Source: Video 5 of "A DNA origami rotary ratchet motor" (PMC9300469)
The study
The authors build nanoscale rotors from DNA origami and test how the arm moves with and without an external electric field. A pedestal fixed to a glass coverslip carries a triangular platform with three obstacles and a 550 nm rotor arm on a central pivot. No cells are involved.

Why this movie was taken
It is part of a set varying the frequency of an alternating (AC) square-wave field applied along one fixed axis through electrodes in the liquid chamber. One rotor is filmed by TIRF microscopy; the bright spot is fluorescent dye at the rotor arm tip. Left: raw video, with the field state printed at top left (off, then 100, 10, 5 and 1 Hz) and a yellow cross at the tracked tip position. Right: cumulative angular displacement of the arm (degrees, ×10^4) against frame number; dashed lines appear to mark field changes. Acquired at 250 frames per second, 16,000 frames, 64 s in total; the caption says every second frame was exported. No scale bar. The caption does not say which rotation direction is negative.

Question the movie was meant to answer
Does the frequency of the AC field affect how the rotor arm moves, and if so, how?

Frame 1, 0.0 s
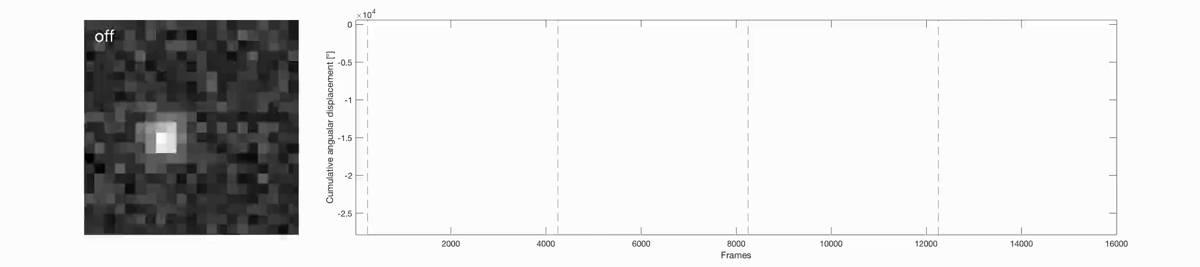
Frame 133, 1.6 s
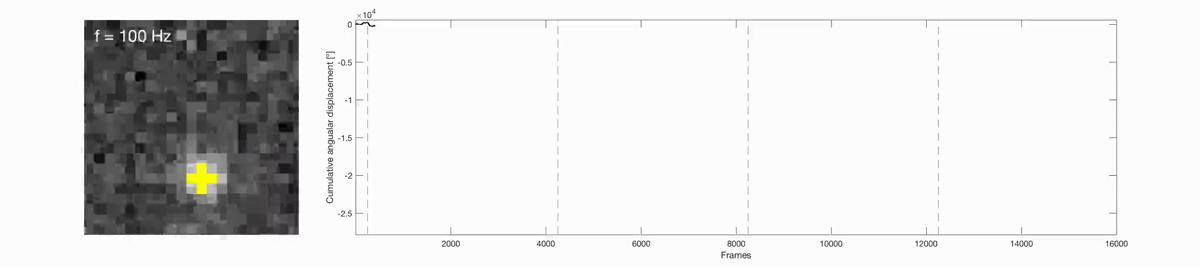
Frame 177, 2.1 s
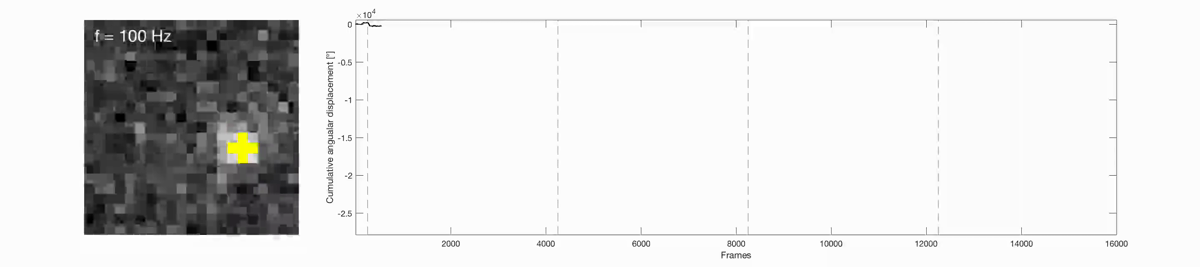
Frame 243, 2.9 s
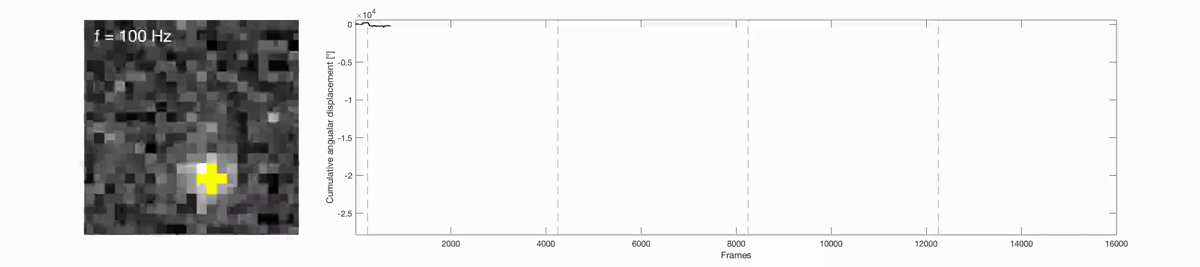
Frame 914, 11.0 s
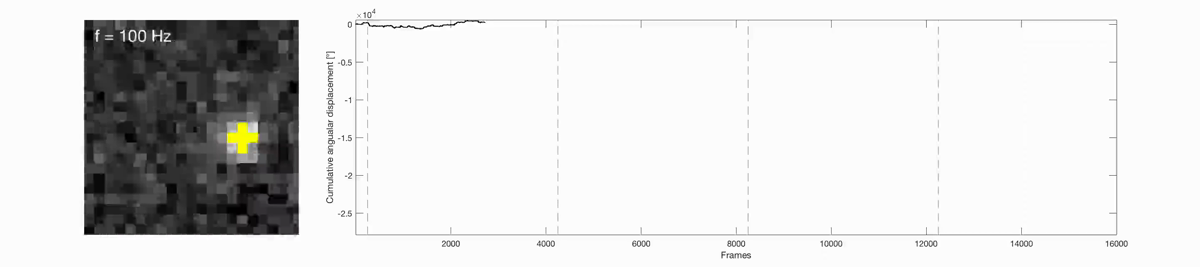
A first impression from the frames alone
Tip contrast depends on orientation with one-fold rather than two-fold symmetry, as if the rotor were tilted or its two wells unequal. Seen: in the sheets the tip stands out strongly over a dark background whenever it is in the left sector (0.0, 3.7, 12.4, 14.3, 16.5, 20.1, 53.0, 60.3, 60.7, 62.2, 64.0 s). It is often weaker over a brighter, noisier background to the right, lower right and bottom (2.9, 35.7, 44.3, 54.3, 56.7 s). The panel seems to be rescaled frame by frame, so a bright background means a dim tip. Known: TIRF excitation falls steeply with height, and polarisation effects on dyes would normally repeat every half turn, so they should not make opposite orientations differ. Inference: the tip may run closer to the glass on one side (tilted platform or arm), which would be a built-in asymmetry that could help choose the turning sense. Alternatively, the arm is held tightly in the left well and blurs within an exposure elsewhere. Brightness would then report well stiffness.

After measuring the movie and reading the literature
DNA rotor tip is brighter on one side
In 3 of 6 filmed DNA rotors, including this one, the glowing tip gives off more light in one direction than in the opposite one; a slight tilt of the arm's circle could explain it but was not tested directly, and the display stretch and arm wobble make the difference look larger than it is.

A rotor arm sweeping flat above the glass should look equally bright wherever it points. In 3 of the 6 rotors I measured, including this one, it does not. Why is not settled: height, polarisation and local illumination could not be measured from these movies.

Part of the first impression is display. Each frame is stretched to its own range, so a dim tip produces a bright, grainy background. After rebuilding the camera pixels, masking the tracking cross and scaling to each frame's noise, integrated tip brightness still varies once per turn, amplitude 0.19, bright to the left, against 0.07 for a twice-per-turn term. Left exceeds right by 28-37% at all four frequencies, and opposite orientations visited close in time differ by a factor of 1.35. Synthetic movies show that a uniform tip gives almost nothing and that blur alone changes the peak, not the integral.

Blur is present as well: the spot is widest at lower right. I therefore compared frames of matched width. The integrated signal persists in this rotor (0.18), in Video 6 (0.21) and in Video 2 (0.19). Whole-ring flux gives less in the main movie, 0.11, falling to 0.07 with matching, and at 10 Hz alone its left-right difference is not significant.

The other three rotors do not support a general rule. Video 1 is weak and has no once-per-turn ring flux; Video 7 changes significance with the detrending; Video 8 is inconclusive. The effect belongs to some rotors only.

In Video 2 it is present with the field off, and its bright side is upward, not left. That argues against a field effect and against one illumination slope for all movies. But the main and Video 6 rotors share a direction, so local fringes remain a serious rival. A circle tilted by a few degrees in the fading excitation field is my preferred reading, about even odds, using assumed depth and radius.

The suggestion that the asymmetry selects turning sense is not supported: the main and Video 6 rotors share a bright side yet turn oppositely (Fig. 3e), though two rotors prove little.

The source paper displays such brightness differences in Extended Data Fig. 6, and its intensity-derived and tracking-derived free energies disagree in Extended Data Fig. 7; the passages read discuss neither as brightness effects. Nearest in print, a dye-cycling rotor paper warns that tilt could distort angles and found no evidence of it. What is left as new is a modest once-per-turn brightness signal in three rotors. Raw stacks of many rotors, mapped by position and polarisation, would decide the cause.

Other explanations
1. Uneven illumination or interference across the ring (about 7 pixels): 18%. For: main and Video 6 share direction. Against: Video 2 points near 78; background around the ring shows no matching side, though camera offset makes that a weak test.

2. Blur or unequal well stiffness only: 8%. For: width modulation in main. Against: effect persists in width-matched frames of main, Video 6 and Video 2; blur simulation gives 0.02. Blur still contributes to peak contrast in main.

3. Dye quenching or sticking near one surface patch: 10%. One-fold and rotor-specific too; not separable from tilt.

4. Excitation polarisation: 6%. Expected two-fold for in-plane dyes (established knowledge). Main, Video 6 and Video 2 have two-fold terms of only 0.03-0.07; a tilted dipole is not excluded. Video 1, with two-fold larger than one-fold, fits this better than tilt.

5. Display stretch only: 3%. Real and explains the bright-background look, but normalised measures keep the effect and the uniform simulation gives about zero.

6. Field lifting the arm: 2%. Present at 100 Hz, and with field off in Video 2.

7. Bleaching or residual analysis bias: 3%. Detrended fits and close-in-time pairs agree for the three clear rotors; Video 7 depends on the detrending, so it is not counted.

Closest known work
Nearest: PMC13721745 (passages opened), dye-cycling DNA origami rotors: says rotor tilt could distort the angle measured from one tip, and found no evidence of this in their study. Left as new: a once-per-turn integrated brightness signal, seen in 3 of 6 rotors of a different device; tilt itself is not shown.

PMC11066961 (passages opened): slightly bent base plates give two preferred orientations and allow directed motion; two-fold and from positions, not brightness.

PMC4788491 (passages opened): earlier rotary apparatus; bearing limits off-axis tilt to about 7 or 14 degrees; no brightness-versus-angle analysis in the passages read.

PMC9300469 (source; passages and figures opened): displays, does not analyse, the brightness difference.

PMC13579214 (opened): no match for tilt, evanescent or intensity. PMC10950783, PMC9047004: seen in search only, not opened.

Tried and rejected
- Raw grey levels: unusable because of per-frame stretch.
- Linear bleaching term: inadequate; replaced by spline (19), polynomial (39) and pairs (34).
- Blur alone: rejected by width matching and simulation, although matching lowers main ring flux from 0.112 to 0.074.
- Brightness as well depth: the most-visited sectors of main (270-300 and 330-360) are dim.
- Field lift: rejected by the 100 Hz segment and Video 2 off segment.
- Illumination slope: background test found no matching side but is weak, so not excluded.
- Bright side selecting turning sense: counter-example in the one comparable pair.
- Measurements against the reading: Video 1 ring flux null; Videos 7 and 8 unstable; Video 6 early part not significant in two of three measures; main 10 Hz ring flux p 0.08; main ring flux about half the spot-fit amplitude, unexplained, though haze at the pivot (1.2 sd per pixel) would dilute it.

